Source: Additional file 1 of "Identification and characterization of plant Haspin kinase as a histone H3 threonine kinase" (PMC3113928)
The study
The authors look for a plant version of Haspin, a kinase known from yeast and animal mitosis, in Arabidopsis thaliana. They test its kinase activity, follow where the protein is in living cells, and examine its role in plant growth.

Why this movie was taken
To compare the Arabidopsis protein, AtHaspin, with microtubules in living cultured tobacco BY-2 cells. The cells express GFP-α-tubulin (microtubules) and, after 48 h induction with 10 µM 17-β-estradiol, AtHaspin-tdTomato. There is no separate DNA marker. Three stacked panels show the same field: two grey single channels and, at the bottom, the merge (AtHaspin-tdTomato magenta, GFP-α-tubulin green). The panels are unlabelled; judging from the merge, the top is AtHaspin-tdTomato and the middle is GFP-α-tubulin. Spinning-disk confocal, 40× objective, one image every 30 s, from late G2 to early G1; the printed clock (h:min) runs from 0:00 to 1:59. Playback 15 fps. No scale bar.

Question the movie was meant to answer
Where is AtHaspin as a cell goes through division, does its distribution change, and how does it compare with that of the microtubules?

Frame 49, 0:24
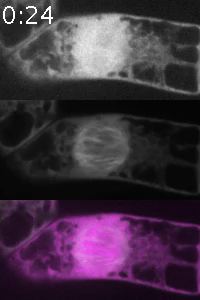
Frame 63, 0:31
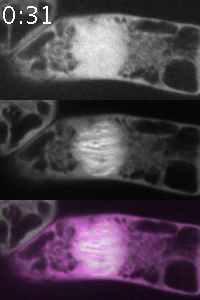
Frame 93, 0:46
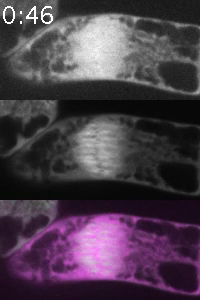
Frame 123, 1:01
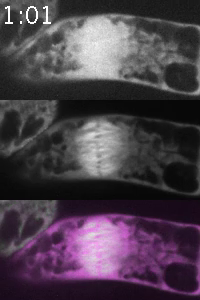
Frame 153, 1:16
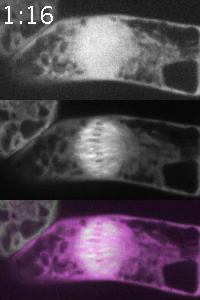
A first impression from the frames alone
Faint AtHaspin excess at the spindle equator under a large diffuse pool. Frames: no plate is visible in single images. The notes' averaging found AtHaspin about 1% brighter where GFP-α-tubulin dips at the equator, but not in gaps elsewhere in the spindle. Established knowledge: Haspin in yeast and animals phosphorylates histone H3 at T3 on mitotic chromosomes. Inference: a small chromosome-bound fraction could be masked by excess induced protein. Simple displacement by microtubules fits poorly, because it should act along the whole spindle.

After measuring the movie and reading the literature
Faint AtHaspin excess where metaphase chromosomes line up
In the one cell filmed, averaging shows 1-3% more AtHaspin at the middle of the metaphase spindle, where chromosomes should lie; the authors already mark this in their own figure of this movie and call it chromosome signal.

What cannot be tested comes first. This is one cell, with no DNA marker and no free tdTomato, so chromosome binding is not shown and displacement by microtubules is not excluded.

After the nuclear envelope breaks down, AtHaspin floods the spindle region, and no plate stands out in single frames. Averaged over frames 69-146, AtHaspin peaks in the same columns as the equatorial tubulin dip. The excess is 5.6 grey levels (2.6%) over linear flanks, in 78 of 78 frames, or 3.0 levels (1.4%) over a cubic baseline, in 75 of 78. It is present in 9 of 9 row bands and all three time thirds, absent just after envelope breakdown, and grows through prometaphase. Background rows at the same columns are flat. It is faint but not noise, and its size depends on the baseline.

The first reader said gaps elsewhere show nothing. That is wrong for the left half-spindle, where AtHaspin also rises as tubulin falls; the right half shows no relation. Matching gaps by tubulin depth gives a mixed answer. In shallow and middling gaps the equator carries more AtHaspin (+2.2 and +2.6 levels over the same site at other times) than the left half (+0.5 and +0.7). In the deepest gaps the left half, with 36 gaps, equals or exceeds it (+3.3 versus +2.0). Equatorial contrast does not change with gap depth, which displacement alone would not give. I therefore prefer a small enrichment on or around chromosomes plus some displacement, at about 60%. That the equatorial gaps are chromosomes is itself inferred.

The other movies cannot decide. S4, at the highest magnification, has axial texture up to 3.6%, enough to hide the band.

The paper already reports the finding. Its text places AtHaspin-tdTomato on chromosomes at the equatorial plate, and Fig. 3B, from this very movie, carries an arrowhead there at 0:49. Fig. 3A shows a clearer AtHaspin-GFP band on Hoechst-stained DNA in one metaphase cell. Fig. 4C has no metaphase cell, and Fig. 3C's line runs along the plate, so neither adds a test. What is left as new is a size, a time course and the evidence of gap-filling outside the plate.

One side lead: the text says AtHaspin localizes with sister chromatids in anaphase. I found no moving band over nine frames, but only a 6-level band would have been seen; a 3-level band would not. Loss at anaphase is therefore not established.

Verdict: real, faint and already in the source paper.

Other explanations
1. Displacement by microtubule bundles or membranes running with them: about 30% as the whole cause, very likely a contributor. FOR: anticorrelation in the left half and at the equator, zero-offset and zero-lag at the equator; deepest left gaps as strong as the equator. AGAINST: depth-matched shallow and middling gaps give less AtHaspin off the equator; equatorial contrast does not scale with gap depth; the row-wise slope accounts for about 1.3 of 5.6 levels, though blur and cell-shape correlation can dilute that slope. Untested: free tdTomato.
2. Broad curvature of a lens-shaped pool: 5-8%. It inflates the linear figure. AGAINST: degrees 2-5 still leave 2.9-4.3 levels and pseudo-equators show no peak.
3. Fixed camera or codec pattern: <3%. AGAINST: absent from background rows and from frames 50-62.
4. GFP bleed-through: <2%. It has the wrong sign, since it would darken tubulin holes.

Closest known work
Nearest: PMC3113928 (opened, source): same claim, movie, stage and place. Left as new here: only a size (1-3%), a time course, and the finding that tubulin gaps outside the plate also carry some AtHaspin.
PMC4535772 (opened, passages): AtHMGB1-EGFP in live BY-2 cells shows metaphase-plate signal above diffuse signal, lost on paraformaldehyde fixation; same kind of signal, different protein. In the passages read, free EGFP is described at interphase only.
PMC9249732 (opened, passages): mammalian H3T3ph concentrates at inner centromeres in prometaphase/metaphase and declines in anaphase; the mark, not the plant kinase.
PMC6912651 (opened, passages): mitotic chromosomes in live animal cells are accessible to freely diffusing GFP probes.
No later plant Haspin localization paper appeared in the searches; coverage is limited to openly licensed titles and abstracts.

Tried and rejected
Fixed column pattern; repeats, clipping, drift; channel offset or lag at the equator (in the left half the best offset was 2 px, r -0.169 versus -0.157 at zero). "No effect in gaps elsewhere": rejected for the left half. Moving anaphase band: not found, with only a 6-level band detectable. Repeat in S4: texture too large. Displacement as the only cause: disfavoured by depth matching, not excluded.

